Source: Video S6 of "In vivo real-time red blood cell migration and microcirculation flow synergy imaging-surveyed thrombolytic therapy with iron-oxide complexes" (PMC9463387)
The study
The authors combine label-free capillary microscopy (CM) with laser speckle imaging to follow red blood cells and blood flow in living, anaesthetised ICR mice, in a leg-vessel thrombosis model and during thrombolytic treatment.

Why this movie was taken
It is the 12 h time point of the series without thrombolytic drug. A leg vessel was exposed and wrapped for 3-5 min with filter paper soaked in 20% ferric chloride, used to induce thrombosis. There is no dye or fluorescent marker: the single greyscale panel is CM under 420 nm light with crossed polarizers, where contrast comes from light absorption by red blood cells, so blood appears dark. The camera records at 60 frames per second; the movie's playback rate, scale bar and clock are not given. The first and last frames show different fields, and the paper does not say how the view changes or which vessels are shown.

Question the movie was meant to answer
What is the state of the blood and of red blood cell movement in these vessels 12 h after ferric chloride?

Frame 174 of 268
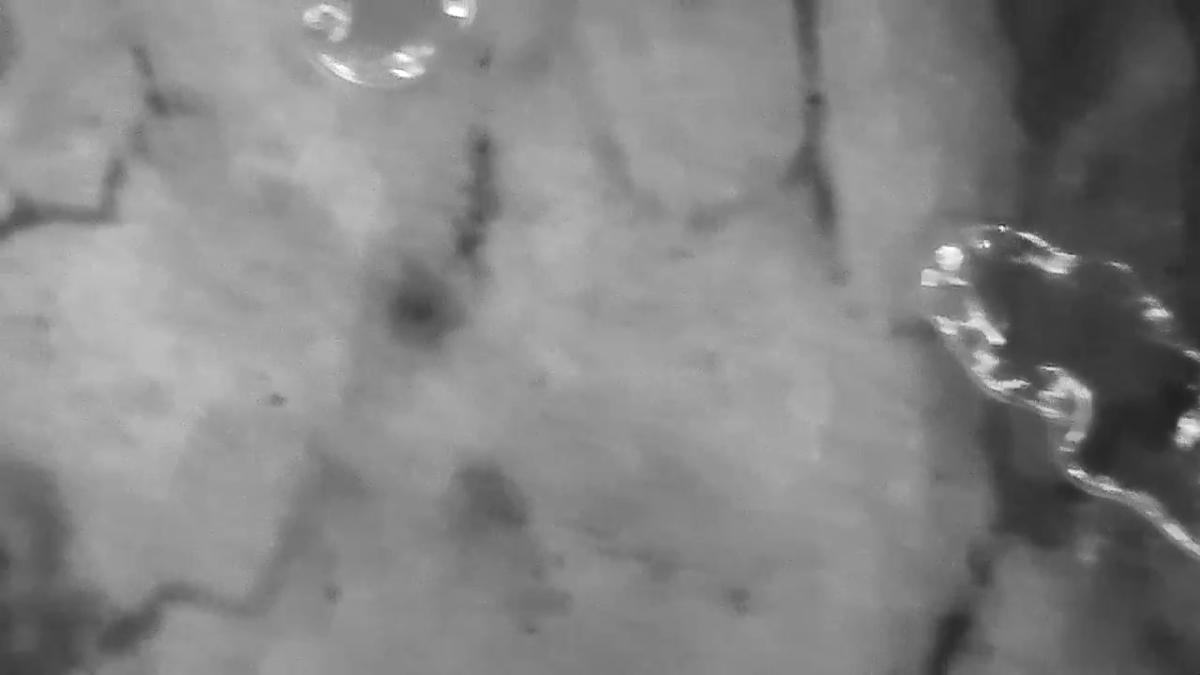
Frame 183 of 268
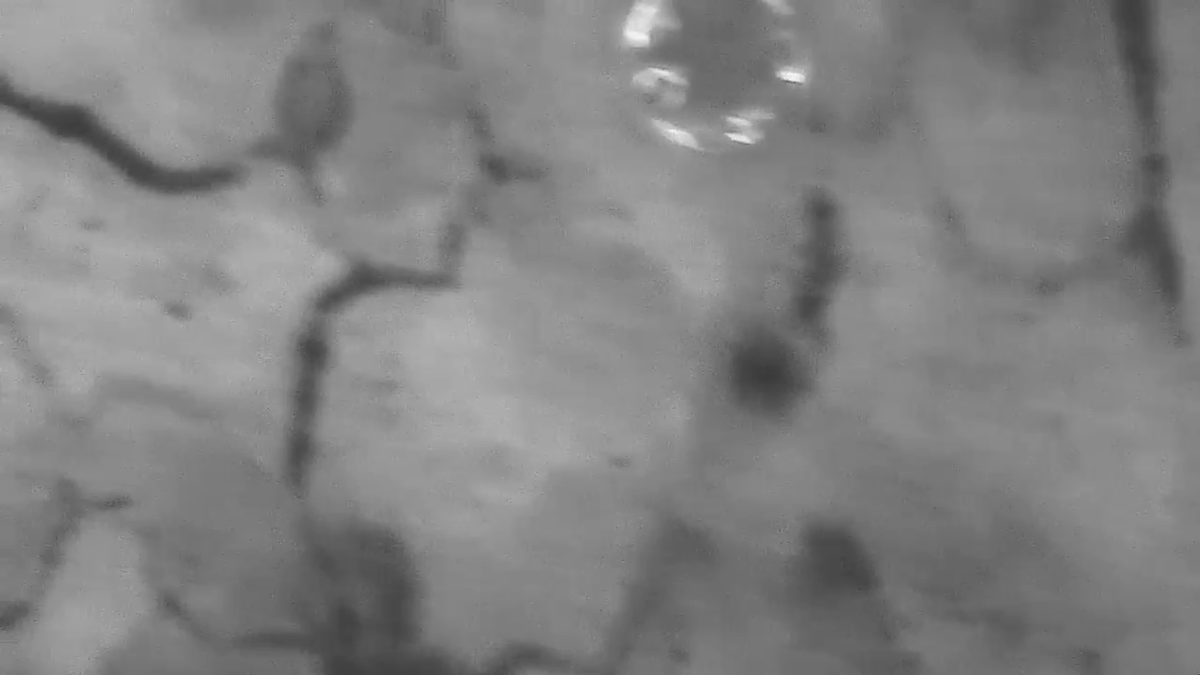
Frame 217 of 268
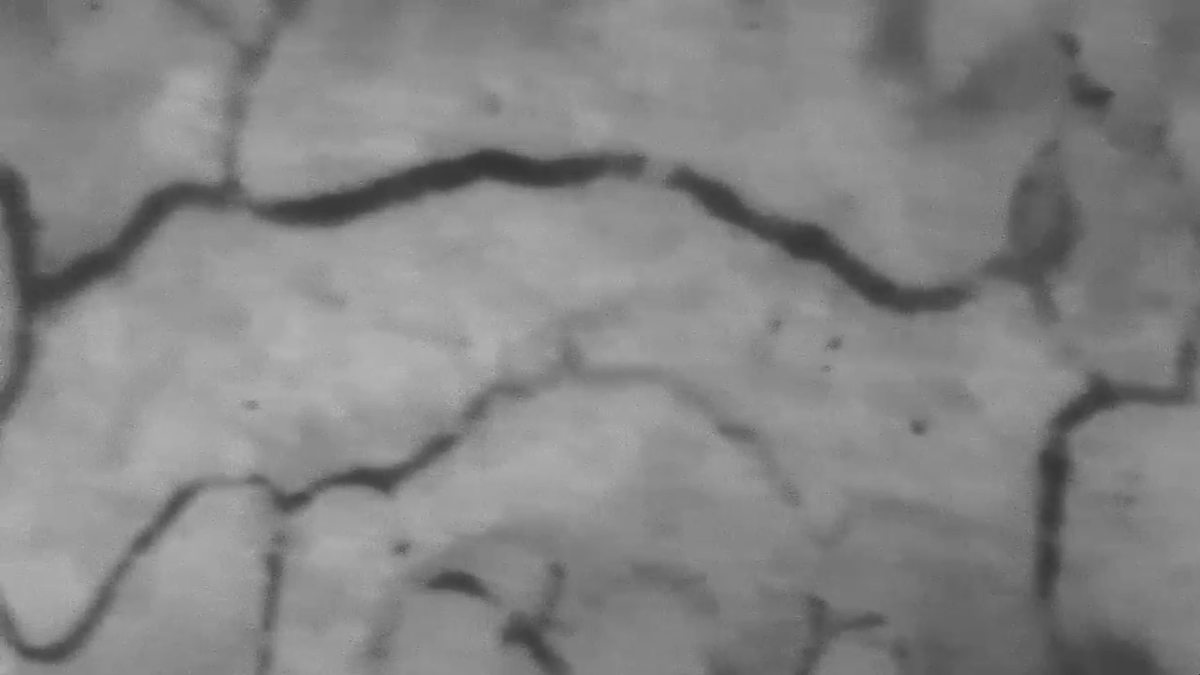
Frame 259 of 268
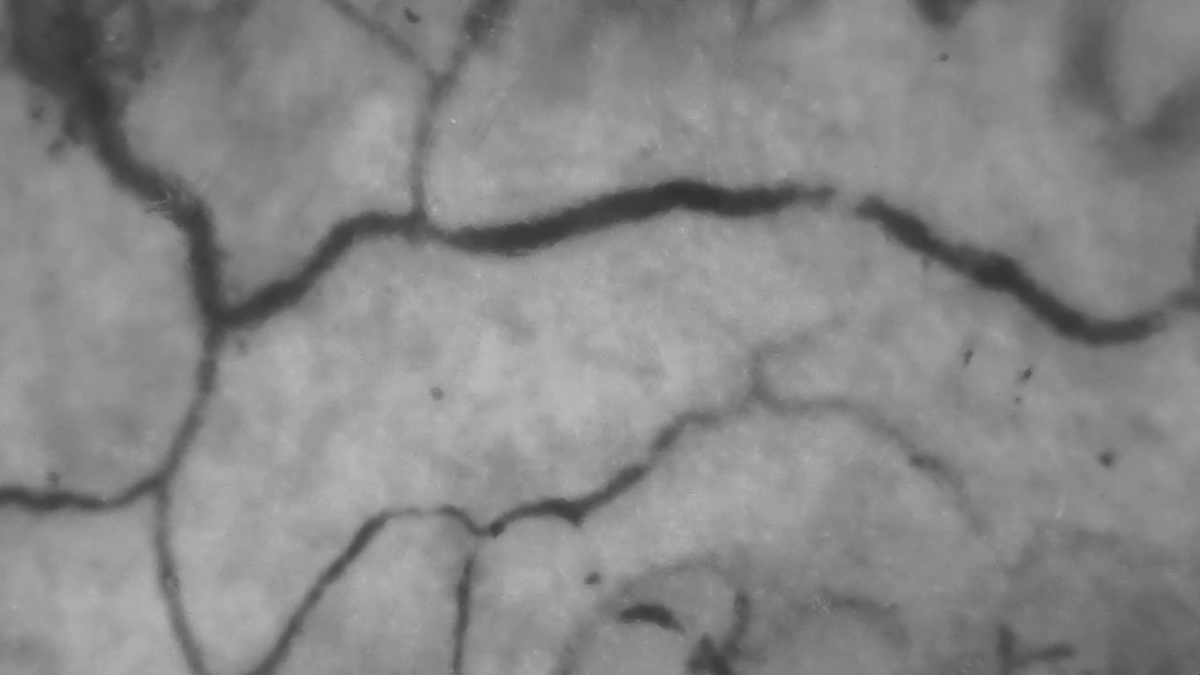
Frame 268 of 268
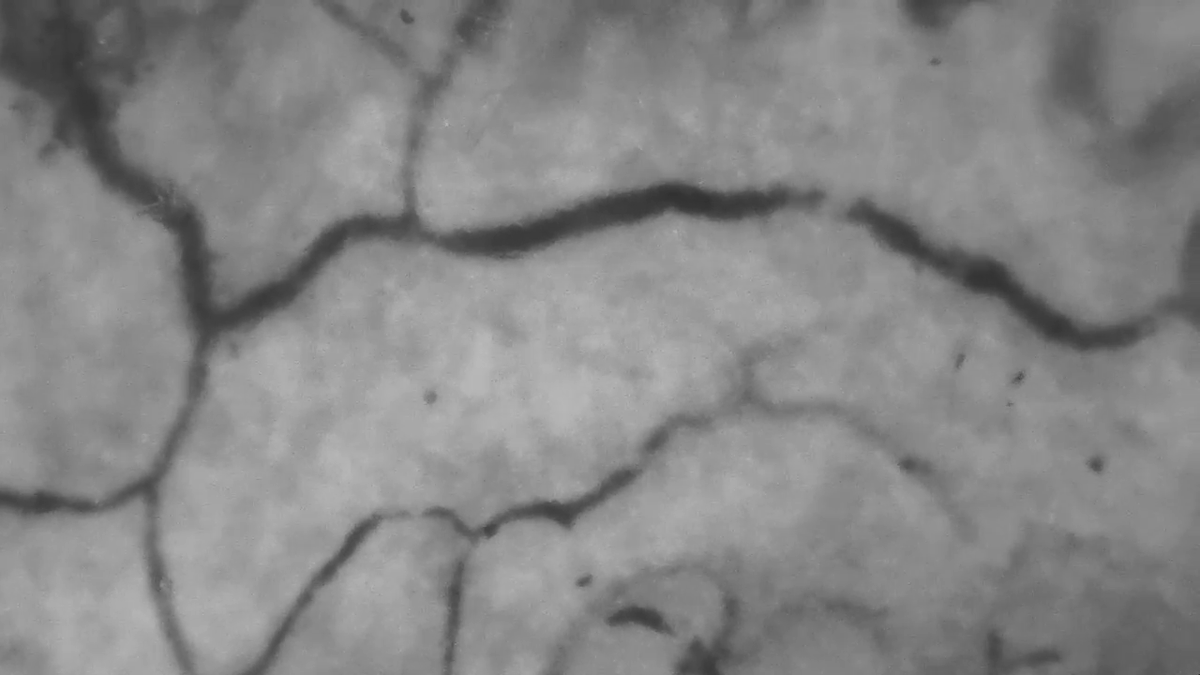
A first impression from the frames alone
A short pale break divides two packed red cell columns and stays fixed in a network where nearby cells can move. Seen: the break is already present at frame 199 and keeps its size and its distance from the neighbouring swelling through frame 268, including the period when gaps move in the connected fine limb. Inference: a plasma gap in an open, pressurised vessel would be expected to move, so this may be a platelet- or fibrin-rich plug, which would be nearly invisible at 420 nm, or a local wall constriction. The blunt column ends make a vessel leaving focus less convincing but do not exclude it. If it is a pale thrombus, label-free absorption imaging would detect it only as missing red cells.

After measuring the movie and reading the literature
A fixed pale break in a stalled vessel
In one vessel of one movie, twelve hours after ferric chloride, a short pale break between two columns of nearly motionless red cells stays in place for about 70 frames, but the imaging cannot tell trapped plasma or a white cell from a clot or a narrowing.

What this break consists of cannot be decided from the movie: no plasma tracer, cell label or focus stack exists, and none of the five other movies opened shows the same network. What follows concerns one break in one vessel.

The break is real. It was matched in 73 of 73 frames as the field panned. Red-cell absorption falls from mostly 0.5-1.0 to about 0.14 over about 32 pixels, roughly one vessel width and perhaps 10 um (scale inferred from Methods). It holds its place, at 399, 402 and 401 pixels along the vessel at three times. Its size is less certain: at a constant grey level it opens from 19 to 26 pixels, while a nearby notch brightens too, so drifting focus or exposure may contribute.

The first reader argued that a plasma gap would move in an open vessel, so a fixed gap may be a plug. I therefore asked whether the blood beside it moves. The pattern along the two adjoining columns stays correlated at 0.92-0.96, against 0.22 and 0.42 in the fine limb. Registered frames with a shift search give the same contrast, 0.96-0.97 against 0.32-0.54. Blood next to the break is thus nearly still, and a trapped plasma pocket or white cell would be still as well. Fixity does not single out a clot.

Several measurements limit this. The arm leading from the Y-junction changed early (0.45-0.66) before settling, so pressure may have reached the vessel. Only 7 of 21 pale peaks in six paths held place, and 2 of the 4 strongest, so fixed breaks are not the rule here. The break is the strongest pale peak in its vessel. The fine limb also shifted sideways by 9-16 pixels, which may lower its correlation, and its roughly 100-pixel gap drift was read by eye. These points keep a plug possible.

A narrowing has some support in the half-density left flank, though the faint residue is vessel-wide. Loss of focus is not clearly supported by edge sharpness but remains open.

White cells are known to appear as absorption gaps at 420 nm (PMC5871877), and fixed patterns are the accepted mark of capillary stalls, most of which last under 8 s (PMC10495839). The source paper plots near-zero speed to 12 h but neither mentions nor shows this break.

I conclude that this is a genuine, stationary red-cell-poor interval beside nearly stopped blood: one new instance of a familiar kind, with trapped plasma or a white cell slightly favoured (about 52%) and a pale clot unproven.

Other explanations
1. Pale platelet/fibrin plug, about 18%. For: fixed in place, strongest break in its vessel, early movement in the upstream arm but not at the break, ferric chloride model. Against: no specific sign; another strong pale stretch in the lower fine vessel is equally fixed. Not tested: no label.
2. Local narrowing, about 14%. For: the left flank drops to about half OD before the break. Against: the faint bridge is about vessel-wide, not a thread, though blur may widen it.
3. Vessel leaving focus or lying under scattering tissue, about 13%. For: the flank loses density at near-constant width (22-24 px) and a faint bridge persists. Against: edge slopes beside the break (0.08-0.11) overlap those elsewhere (0.08-0.15), and no bright strand crosses it. Slopes in the break itself (0.075-0.085) are at the low end. No focus stack.
4. Image artefact, about 3%. Against: the break travels with the tissue for more than 600 px of pan.

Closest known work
Nearest: PMC5871877 (passages opened): at 420 nm white cells appear as absorption gaps in capillary red-cell streams, with earlier fluorescent confirmation cited. Same: wavelength, pale gap about one vessel wide. Differs: flowing human nailfold, moving gaps. 
PMC10495839 (passages opened): stalled capillaries are recognised by red-cell shadows and along-vessel intensity that stay fixed and correlated; most stalls <8 s. Differs: mouse cortex, two-photon plasma label, no ferric chloride.
Left as new: only this single instance, a stationary gap in a small vessel after ferric chloride seen label-free; no new mechanism.
Abstract openings only: PMC7763965 (white cells as visual gaps), PMC8962364 (leukocyte adhesion and capillary stalling), PMC4116643 (ferric chloride carotid model).

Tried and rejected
My earlier statement that the whole thick vessel is still and that pale stretches generally stand still: narrowed, because the Y arm moved early and only 7 of 21 pale peaks held place. Crossing bright strand: a bright patch ends above the vessel. Defocus as sole cause: edge slopes do not clearly favour it. Slow widening as biology: not accepted, a nearby notch brightened in parallel. Earlier time points: network not covered. Speed in mm/s: playback rate and scale not given. Three searches on plugs, stasis and ferric chloride found no direct match; they match titles and abstracts only, so absence is weak evidence.

